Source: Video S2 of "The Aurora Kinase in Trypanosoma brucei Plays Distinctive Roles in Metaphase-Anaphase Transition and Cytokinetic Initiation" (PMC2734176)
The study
The authors add VX-680, a small-molecule inhibitor of the Aurora-like kinase TbAUK1, to synchronized procyclic Trypanosoma brucei at different cell cycle stages, and follow the cell cycle and the chromosomal passenger complex (TbAUK1, TbCPC1, TbCPC2).

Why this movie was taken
It is the live-cell test of early drug addition. Cells with endogenously tagged TbCPC2-EYFP were synchronized in late S phase with hydroxyurea, released, and given 30 µM VX-680 at release. They were filmed on an agarose pad. Four panels, left to right: DIC (labelled DIC-N2); YFP, TbCPC2-EYFP (green); DAPI channel, DNA (red; the methods say Hoechst 33342); and a merge of green and red (labelled Custom). The printed clock runs from 000 to 360 min; the text suggests 000 is about 2 h after release, but the caption says 8 h of imaging, so this is unsure. Stated frame interval 1 or 2 min. Scale bar length not given. Several cells are in view.

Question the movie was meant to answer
With the kinase inhibitor present from release, where is TbCPC2-EYFP over time, and what happens to the DNA and the cell?

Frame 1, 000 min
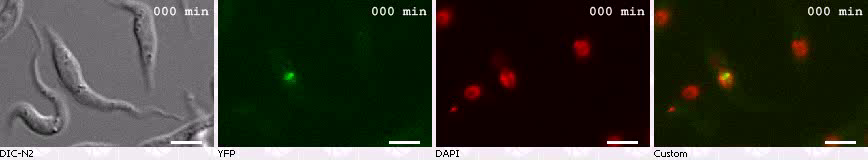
Each procyclic trypanosome carries one nucleus and one kinetoplast, the mitochondrial DNA mass, and both must be duplicated and separated before the cell splits. Mitosis is closed: the spindle forms inside an intact nuclear envelope. The chromosomal passenger complex, TbAUK1 kinase with TbCPC1 and TbCPC2, is known from untreated cells to gather on chromosomes, move to the central spindle at anaphase, then leave the nucleus for the cell surface and travel with the cleavage furrow from the anterior end toward the posterior. VX-680 has been present since release from hydroxyurea, so the movie tests whether those relocations, chromosome segregation and division still occur when kinase activity is blocked early.

The central cell has concentrated TbCPC2-EYFP in one compact spot overlapping its single, undivided nucleus, so the complex is still nuclear and probably on chromatin or an early spindle. This fits a stage between late S/G2 and metaphase; one frame cannot separate these. The DNA is uneven around darker interior, probably the nucleolus, as in the ring-like neighbouring nucleus, beside which a small spot is probably a kinetoplast. The neighbours lack an obvious TbCPC2 focus, perhaps because they are at another stage or out of focus. No cleavage furrow is evident in the slender, tapering central cell.

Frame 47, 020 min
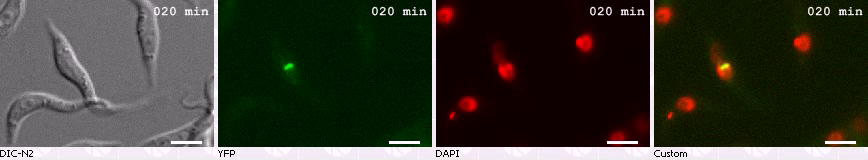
The central cell keeps TbCPC2-EYFP inside its single, undivided nucleus. Over these 20 minutes the complex shifts between a compact focus, closely paired spots and a short bar, with no lasting separation of the spots. The bar at 20 min lies roughly across the cell's long axis, beside a notch in the DNA. It could be the complex gathered on aligned chromosomes or on part of a short spindle, but its variable shape could also come from the nucleus tilting, so I would not call this a stage transition.

The central cell's kinetoplast probably starts to separate meanwhile. The blurred DNA mass posterior to the nucleus is single until 14 min, lengthens at 16 to 18 min and shows two maxima at 20 min, although it is out of focus. Nothing in the nucleus resembles anaphase: the DNA has neither elongated nor split, and TbCPC2 has not moved to the cell surface. Twenty minutes is too short to call this an arrest by VX-680.

The neighbouring cell bends and changes position, so its flagellum is probably still beating, while its one nucleus and kinetoplast remain undivided.

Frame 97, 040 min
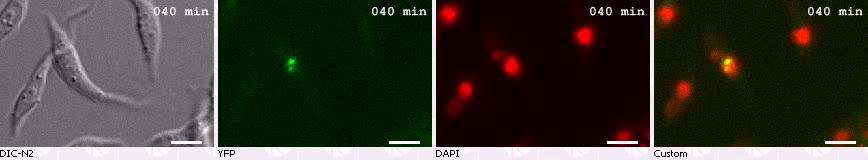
The central cell still holds TbCPC2-EYFP in its one nucleus, but the complex has changed arrangement. The bar turns toward the cell's long axis by 26 min, then resolves by 30 min into two closely apposed foci that persist to 40 min. This is steadier than the earlier flicker between shapes. The foci could be two clusters of chromatin-bound complex, or two parts of a short spindle, but a bar seen at a new angle as the nucleus turns could also look paired.

If anaphase had begun, the foci should move apart and the DNA should stretch. Instead they stay close for 10 minutes and the nuclear DNA stays one oval. Its notch disappears, but the DNA signal is also brightening toward the display limit, probably as Hoechst enters, so that says little about chromatin. Segregation has not started, which fits a block by VX-680 but does not yet prove one.

The kinetoplast DNA now looks double. At 24 min a sharp spot lies just posterior to the nucleus with a fainter, blurred one beyond it, about three-quarters of a nuclear width away; the outer one then stays faint and out of focus. The neighbour swims and reorients, so motility persists; its kinetoplast blurs as it leaves focus, and its nucleus stays single.

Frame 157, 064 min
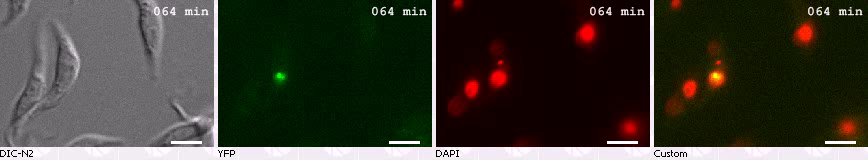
The central cell still holds TbCPC2-EYFP in one undivided nucleus, and the complex has not progressed toward anaphase. The two foci seen at 40 min merge into a short bar by 44 min. The bar persists to 60 min, roughly across the cell's long axis and toward the posterior side of the nucleus, then looks like a compact spot once the cell bends and turns at 64 min. The paired foci were therefore not separating; they were probably the same structure in another arrangement or view. A transverse bar would suit complex on aligned chromosomes, though a tilted short spindle is possible.

The two extranuclear DNA signals posterior to the nucleus are clearest at 62 to 64 min, one sharp and one blurred by defocus, and their gap has grown to about one nuclear width. They are probably two separating kinetoplasts. In untreated procyclics kinetoplasts separate before nuclear division, so two kinetoplasts with one nucleus is also a normal pre-anaphase state; the growing delay fits VX-680 inhibition without proving it. No furrow is evident, and the cell body and flagellum still move.

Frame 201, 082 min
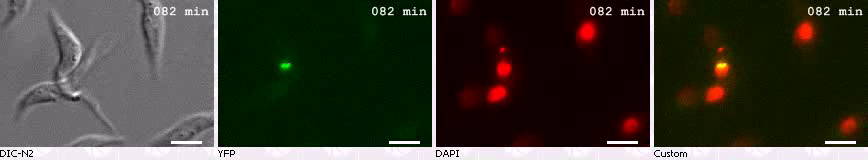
TbCPC2-EYFP stays inside the central cell's single nucleus, and the cell still shows no anaphase. The complex is a short bar at 66 min, turns oblique across the nuclear DNA by 70 to 74 min, resolves into two close foci at 78 min, and is again one transverse bar on the posterior side of the nucleus at 82 min. Because the pair rejoins within 4 minutes, it again looks like one structure seen at changing angles or focus rather than separating halves. Complex on aligned chromosomes or a short spindle remain possible. The DNA stays compact, and no TbCPC2 appears at the cell surface.

The two extranuclear DNA signals keep their order through the cell's bending, and the blurred one sharpens briefly at 74 min, as does the neighbour's kinetoplast. This supports two kinetoplasts at different depths. They now sit roughly one nuclear width apart, so kinetoplast segregation is under way while the nucleus waits, consistent with VX-680 blocking mitosis. No furrow is evident. The neighbour swings across the central cell's anterior end, still motile and with one nucleus.

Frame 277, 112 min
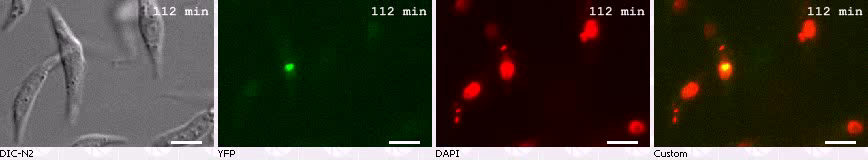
The neighbouring cell segregates its kinetoplast DNA while its nucleus stays single. Its kinetoplast is one short mass at 86 min and blurs out of focus at 90 min. It looks elongated at 96 to 102 min, two-lobed at 106 min and clearly split in two by 112 min. In trypanosomes, kinetoplast DNA is physically linked to the flagellar basal bodies, so separating basal bodies, driven by cytoplasmic microtubules, probably pull the halves apart. That this happens in VX-680 suggests the step does not need the inhibited kinase activity, although tilting could exaggerate the final spacing. The cell has only a faint TbCPC2 haze near its nucleus, so it is probably behind the central cell in the nuclear cycle.

The central cell makes no comparable nuclear progress. TbCPC2-EYFP passes through paired foci around 86 to 90 min and returns to a compact spot, always over one nucleus. The slight lengthening of the DNA at 112 min is too small to call anaphase. No furrow or surface TbCPC2 appears, strengthening the case for a mitotic block.

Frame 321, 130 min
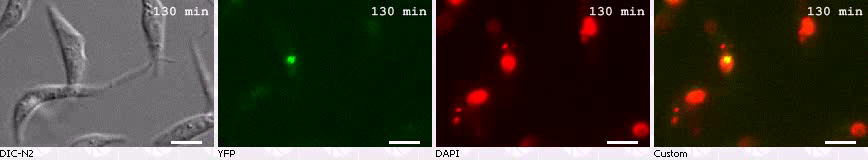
The neighbouring cell has truly divided its kinetoplast DNA. The two masses blur together at 120 to 122 min as that end of the cell leaves focus, then return as two distinct spots at 126 and 130 min with similar spacing. A tilted single kinetoplast would be unlikely to look split again after the cell had bent and reoriented. Its nucleus remains one mass with only a faint TbCPC2-EYFP haze. The nuclear DNA looks longer at 130 min, but the cell is stretched and sharply bent then, so this is probably shape or orientation rather than anaphase.

The central cell makes no mitotic progress. TbCPC2-EYFP stays a compact, at times slightly two-lobed focus on the posterior side of the nucleus. The DNA remains oval to 126 min and is rounder by 130 min, so the slight lengthening noted at 112 min did not lead to segregation. Without a furrow or surface TbCPC2, this longer wait fits VX-680 holding the cell before anaphase, while the neighbour's vigorous bending shows motility continues in the drug.

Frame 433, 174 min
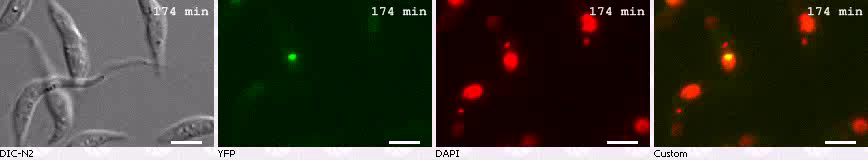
Three cells now show kinetoplast movement without nuclear division. The neighbouring cell keeps pulling its two kinetoplasts apart: their spacing grows by roughly half, mostly between 130 and 160 min, as the posterior one moves away from the nucleus; its later blurring is defocus. Microtubule-driven movement of the attached basal bodies probably continues in VX-680, although bending could change the apparent distance. Its nucleus stays one oval of similar length, confirming that its stretch at 130 min was not anaphase, and TbCPC2-EYFP remains only a faint haze there.

The central cell's kinetoplasts also spread by about a third over the interval, to nearly two nuclear widths. Yet its nucleus is still stalled before anaphase. TbCPC2 looks two-lobed at 138 to 152 min, then oblique, and is compact again by 166 to 174 min, always on the posterior side of one undivided nucleus. Holding the complex there for nearly three hours, with no spreading foci or surface signal, strengthens the case for a block.

In a third, nearly stationary cell, a kinetoplast comes clear of the nuclear edge by 132 min and then moves about one nuclear width toward the tapered, probably posterior, tip. A second bump at the nuclear edge to about 158 min suggests that this kinetoplast too has divided. No furrow is evident; the extra body crossing below the central cell at 174 min is probably another swimming cell, not a daughter.

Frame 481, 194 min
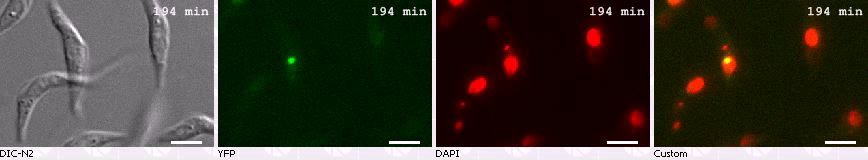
The central cell remains held before anaphase. TbCPC2-EYFP shifts between a slightly two-lobed focus, a short oblique bar and a compact spot, always on the posterior side of one nucleus. Its DNA neither splits nor steadily lengthens, and no TbCPC2 reaches the cell surface. A cell blocked by VX-680 would look like this, with the complex still retained on chromatin or a short spindle.

The neighbouring cell still has two kinetoplasts and one nucleus. Its posterior kinetoplast sharpens again at 194 min with similar spacing, so the separation has held but not obviously grown. A second DNA mass beside its nucleus at 180 min is gone by 184 min, while the nucleus keeps its size; that mass probably belonged to a cell swimming past, not to a dividing nucleus. The extra body beneath the central cell at 174 min has likewise left by 178 min, supporting a swimmer rather than a daughter. No cleavage furrow is evident in either cell.

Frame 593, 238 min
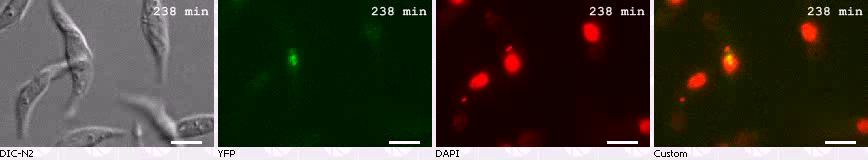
The central cell still shows no anaphase. TbCPC2-EYFP alternates between a compact spot and a short oblique bar on the posterior side of its one nucleus, then from about 226 min lengthens along the cell's long axis. By 238 min it is spread into closely spaced patches. Its peak is lower but its total signal is unchanged, so the complex has spread rather than been lost or bleached. It could be loosening on chromatin or lying along a short spindle, but a turning or slightly defocused nucleus would look similar. The main patches still overlap one undivided DNA mass, so I would not call this relocation to a central spindle. No clear surface TbCPC2 or furrow appears.

The central cell's kinetoplasts reach more than two nuclear widths apart, while the nearer one has drawn closer to the nucleus. The neighbouring cell also keeps one nucleus, and its kinetoplasts spread by about a fifth more. Its posterior one blurs from 202 min and is very faint by 238 min, while the other stays sharp, so defocus is more likely than DNA loss. Both cells thus retain one nucleus while kinetoplast separation continues, consistent with VX-680 blocking mitosis while the kinetoplast cycle proceeds.

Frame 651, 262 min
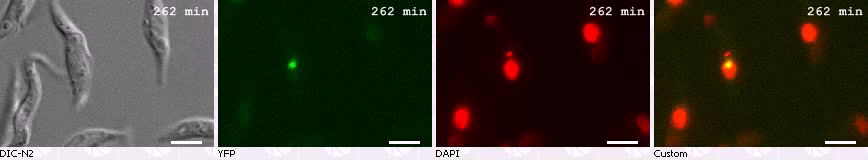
The central cell is still held before anaphase, and its TbCPC2-EYFP has drawn back together. The patches seen at 238 min give way to one bright focus by 246 min, which then alternates between a short bar and a compact spot through 262 min, always on the posterior side of one nucleus. A faint companion spot lies just beyond the nuclear DNA, beside the nearer kinetoplast, until about 248 min. It could be a little displaced complex or an autofluorescent granule; it is too brief and faint to call relocation. Nuclear tilt or defocus probably explains the earlier spread. The retained complex probably still sits on unseparated chromosomes or a short spindle, as expected if VX-680 blocks the kinase activity needed to progress. The more posterior kinetoplast sharpens briefly at 246 min, again supporting two segregated kinetoplasts with one nucleus.

The neighbouring cell keeps its one nucleus and two kinetoplasts until 260 min, then breaks away from its place, sliding posteriorly and straightening by 262 min. Its nucleus remains single; its kinetoplasts have probably left the field or focus rather than disappeared. A broad YFP haze beside the central cell at 252 min belongs to a passing swimmer. Motility persists, but no furrow or surface TbCPC2 is evident.

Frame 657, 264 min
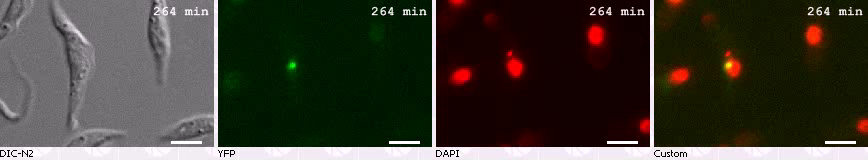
The central cell remains held before anaphase while VX-680 leaves its motility intact. In 2 minutes its body straightens and its tapered anterior end reaches further forward, which flagellar beating and body flexing explain better than growth. No cleavage furrow appears.

TbCPC2-EYFP is still one compact focus, now at the posterior edge of a slightly tilted nucleus. The nucleus has shifted sideways relative to the nearby kinetoplast, as if it turned when the cell straightened. I would not read the edge position as TbCPC2 leaving the nucleus: the focus itself hardly moved, and the cell may have moved between exposures. The DNA neither lengthens nor splits.

The neighbouring cell that divided its kinetoplast has broken away and now swings quickly. Its single nucleus changes from lying along one direction to nearly perpendicular, and its TbCPC2 haze, DNA and body no longer align, showing movement between channels. That is reorientation, not mitosis. The third, nearly stationary cell also keeps one nucleus.

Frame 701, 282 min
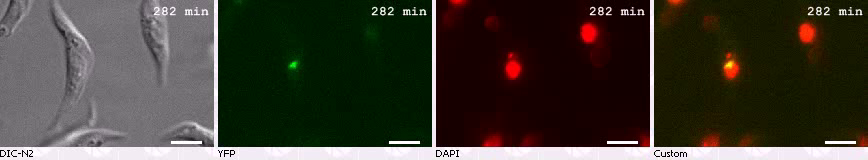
The central cell is still held before anaphase, and TbCPC2-EYFP remains inside its one nucleus. By 266 min the focus again clearly overlaps the posterior part of the nuclear DNA, so its edge position at 264 min was not an exit from the nucleus. The same sideways offset recurs at 280 min and is gone at 282 min, as movement between exposures would produce. The complex alternates between a compact spot and a short transverse or oblique bar without stretching into a longer structure. VX-680 probably leaves it on unseparated chromosomes or a short spindle, unable to progress. The DNA stays one compact oval, and no surface TbCPC2 or furrow appears.

The more posterior kinetoplast sharpens around 274 to 278 min and blurs again while the one beside the nucleus persists, supporting two segregated kinetoplasts at different depths. The cell looks shorter and blunter at 266 min, then tapers again, so its anterior end probably bends out of focus. The departed neighbour's nucleus has left view by 266 min. The third, nearly stationary cell keeps one nucleus with only a TbCPC2 haze, and a fainter DNA spot about one nuclear width toward its posterior tip, sharpest at 280 min, is probably its kinetoplast.

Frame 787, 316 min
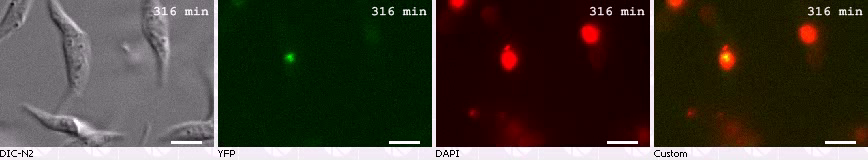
The central cell still does not enter anaphase, more than five hours into the recording. TbCPC2-EYFP alternates between a compact focus and a short transverse bar, clearest at 298 to 304 min, and never leaves its one oval nucleus. It reaches the nuclear edge at 292 to 298 min but overlaps the DNA more fully by 316 min, so nuclear tilt or movement between exposures explains this better than export. The nearer kinetoplast lies against the nucleus and cannot be resolved from it by 310 min, through rotation, defocus or a closer approach of the two. The farther one sharpens around 288 to 298 min and lies about two and a half nuclear widths from the nearer one, so both persist.

Swimming cells pass the central cell's anterior end. One at 304 to 312 min shows two kinetoplast-like spots near a blurred nucleus, possibly the same kinetoplast-ahead-of-nucleus state, although overlapping cells could mimic it. It lies close to where the departed neighbour used to be, so it may be that cell returning. The third, nearly stationary cell keeps one nucleus with a blurred kinetoplast on its posterior side. With no furrow or surface TbCPC2 evident, VX-680 probably still holds the central cell before chromosome separation, while nearby cells remain motile.

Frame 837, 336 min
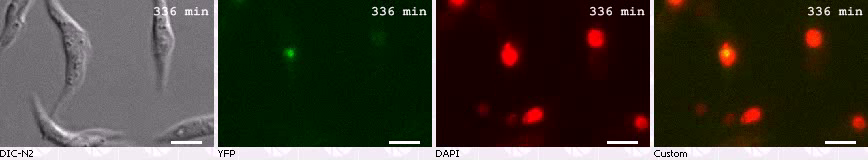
The central cell is still held before anaphase. TbCPC2-EYFP is a short transverse bar at 318 to 322 min, then a compact focus again, always over the posterior half of one nucleus. The nuclear DNA looks lobed at 326 min, but a swimming cell lies across it then, and the nucleus is a smooth oval by 330 min. That was overlap, not chromosome segregation. The near kinetoplast sits against the nuclear edge and the farther one remains a blurred spot, so kinetoplast DNA stays segregated beside an undivided nucleus.

A motile cell at the central cell's anterior end repeatedly shows one nucleus with two fainter DNA spots in line, clearest at 336 min. This supports divided kinetoplasts beside an undivided nucleus, although overlapping bodies could mislead, and it may be the departed neighbour rather than a new cell. Its contact with the central cell is probably a collision, since no furrow preceded it. The third, nearly stationary cell keeps one nucleus, a blurred kinetoplast on its posterior side and a TbCPC2 haze. VX-680 probably still blocks nuclear progress while flagellar motility continues.

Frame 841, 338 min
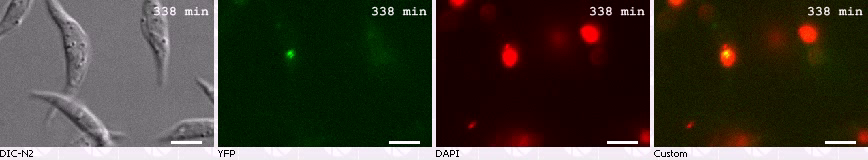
The central cell stays blocked before anaphase: TbCPC2-EYFP remains a small, slightly irregular focus within the posterior half of one smooth oval nucleus. The near kinetoplast shows again as a small point touching the posterior edge of that nucleus. A very faint YFP dot in the posterior cytoplasm, seen also at 330 min but not between, is too brief to be relocation of the complex. The cell crossing the central cell's anterior end has swung to a new angle, and the central cell's thin tip seems to continue beyond it. This supports a collision between two motile cells rather than late division.

The third, nearly stationary cell keeps the fainter DNA mass on the posterior side of its nucleus that has been there for over two hours; it is probably that cell's own kinetoplast DNA out of focus. I would not call it mitosis, because the nucleus has not shrunk and no DNA bridge joins the two masses. The broad TbCPC2-EYFP haze beside it, and another diffuse DNA haze between the two cells with no obvious body, are new at this time and probably come from swimmers out of focus or moving between exposures.

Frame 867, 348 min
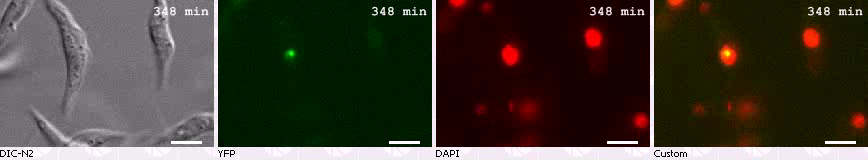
The central cell stays blocked before anaphase and has now come free of the cell it was touching. TbCPC2-EYFP remains one compact focus over the posterior half of a single oval nucleus, without stretching, splitting or reaching the surface. The near kinetoplast shows intermittently at the posterior nuclear edge. The crossing cell swings away by 342 min and is clearly apart by 348 min, leaving the central cell's anterior end intact and tapered. This confirms a collision, not cytokinesis.

That motile cell again shows two small DNA spots in line with one blurred nucleus at 344 and 348 min, supporting divided kinetoplasts with an undivided nucleus, although neighbouring bodies could contribute.

The faint DNA on the posterior side of the third, nearly stationary cell's nucleus persists after the passing haze has gone. It is probably that cell's defocused kinetoplast DNA, held apart from a nucleus that keeps its size, which argues against mitosis. So this cell too probably still separates kinetoplast from nucleus without dividing the nucleus.

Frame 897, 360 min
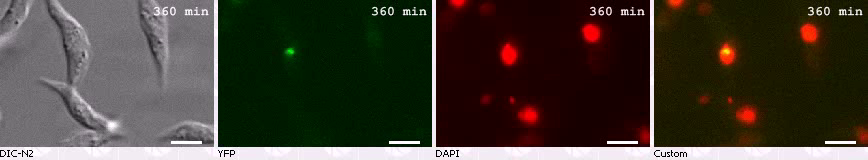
The central cell ends the recording without entering anaphase. TbCPC2-EYFP stays compact through 358 min and is a short transverse bar at 360 min, still over the posterior half of one oval nucleus; the near kinetoplast intermittently shows at that nucleus's posterior edge. Over six hours the complex never moved to a central spindle or the cell surface, and no furrow formed. VX-680 thus probably prevents the TbAUK1 activity needed for chromosome separation and complex relocation, while kinetoplast segregation and motility continue. Without an untreated cell here, hydroxyurea or light damage cannot be excluded.

Cells swim rapidly past between frames, and one again touches the central cell's anterior tip at 360 min, after clear separation at 354 min, so this is renewed contact, not cytokinesis. That visitor's nucleus is now in focus, single and without a TbCPC2 focus, with two DNA spots in line: probably divided kinetoplasts. The third, nearly stationary cell also keeps one nucleus.

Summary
A procyclic trypanosome must segregate both its kinetoplast and its nucleus before dividing. In untreated cells the chromosomal passenger complex moves from chromosomes to the central spindle, then to the cell surface and furrow. Here, with VX-680 present, one central cell kept TbCPC2-EYFP in a single undivided nucleus from 000 to 360 min. The complex alternated between a compact focus, a close pair and a short bar (clear at 082 min), and spread briefly into patches around 226 to 240 min without losing total signal. It probably sat on unseparated chromosomes or a short spindle, seen at changing angles. Meanwhile this cell's kinetoplast DNA looked double from 20 to 24 min, and the gap grew from about three-quarters of a nuclear width to about two and a half by 300 min. A neighbour divided its kinetoplast by 112 min and kept widening the gap until it swam off at 262 min, and a third, stationary cell moved kinetoplast DNA away from its nucleus from 132 min; neither divided its nucleus. Cells kept moving, and none visibly divided.

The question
TbCPC2-EYFP stayed in the central cell's nucleus throughout, and I saw no convincing move to a central spindle or the cell surface (000, 082, 316 and 360 min). The nuclear DNA never separated, and no furrow formed. The contact at 360 min is renewed touching by a swimmer, not cytokinesis. In the paper's untreated movie, which starts in anaphase, the complex left the midzone by about 84 min and the daughters were drawing apart by 151 to 159 min; in another untreated cell on agarose it took about 100 min from metaphase plate to late anaphase (PMC2583928). Six hours is therefore long, although the first two or three were not decisive. The movie answers clearly for location and fate in this one cell, but only partly for mechanism. Selective inhibition of TbAUK1 elsewhere arrests procyclics in metaphase with one nucleus and two kinetoplasts (PMC10827227), which fits. Without a spindle marker or a matched untreated cell I cannot fix the stage or exclude hydroxyurea, light or agarose effects. The uncertain clock start does not change this.

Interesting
1. Kinetoplast separation continued for hours without nuclear division, in the central cell (024 to 300 min) and the neighbour (102 to 260 min). TbAUK1 depletion also increases kinetoplast spacing in cells with one nucleus (PMC10827227). Basal body separation probably does not need the inhibited activity. I am fairly sure of the separation, less of the mechanism. Film a basal body marker with VX-680 or TbAUK1 RNAi.

2. The neighbour and the third cell showed only a TbCPC2 haze, even with kinetoplasts segregating. Early inhibition may prevent the complex from concentrating, whereas the central cell already had its focus. Delayed nuclear progress, low expression or defocus could also explain it, so confidence is low. Add drug at staged times and quantify foci in focal stacks of many cells, with kinetochore and spindle markers.

3. The central cell's near kinetoplast lay clear of the nucleus at 082 min but against its edge at 316 min. The distance to the nuclear centre fell by about a third while the far kinetoplast moved away, so simple foreshortening does not explain it. The stalled nucleus may drift posteriorly. Rotation could still contribute, so confidence is moderate. Measure distances in three dimensions, with a nuclear envelope marker, in treated and untreated cells.

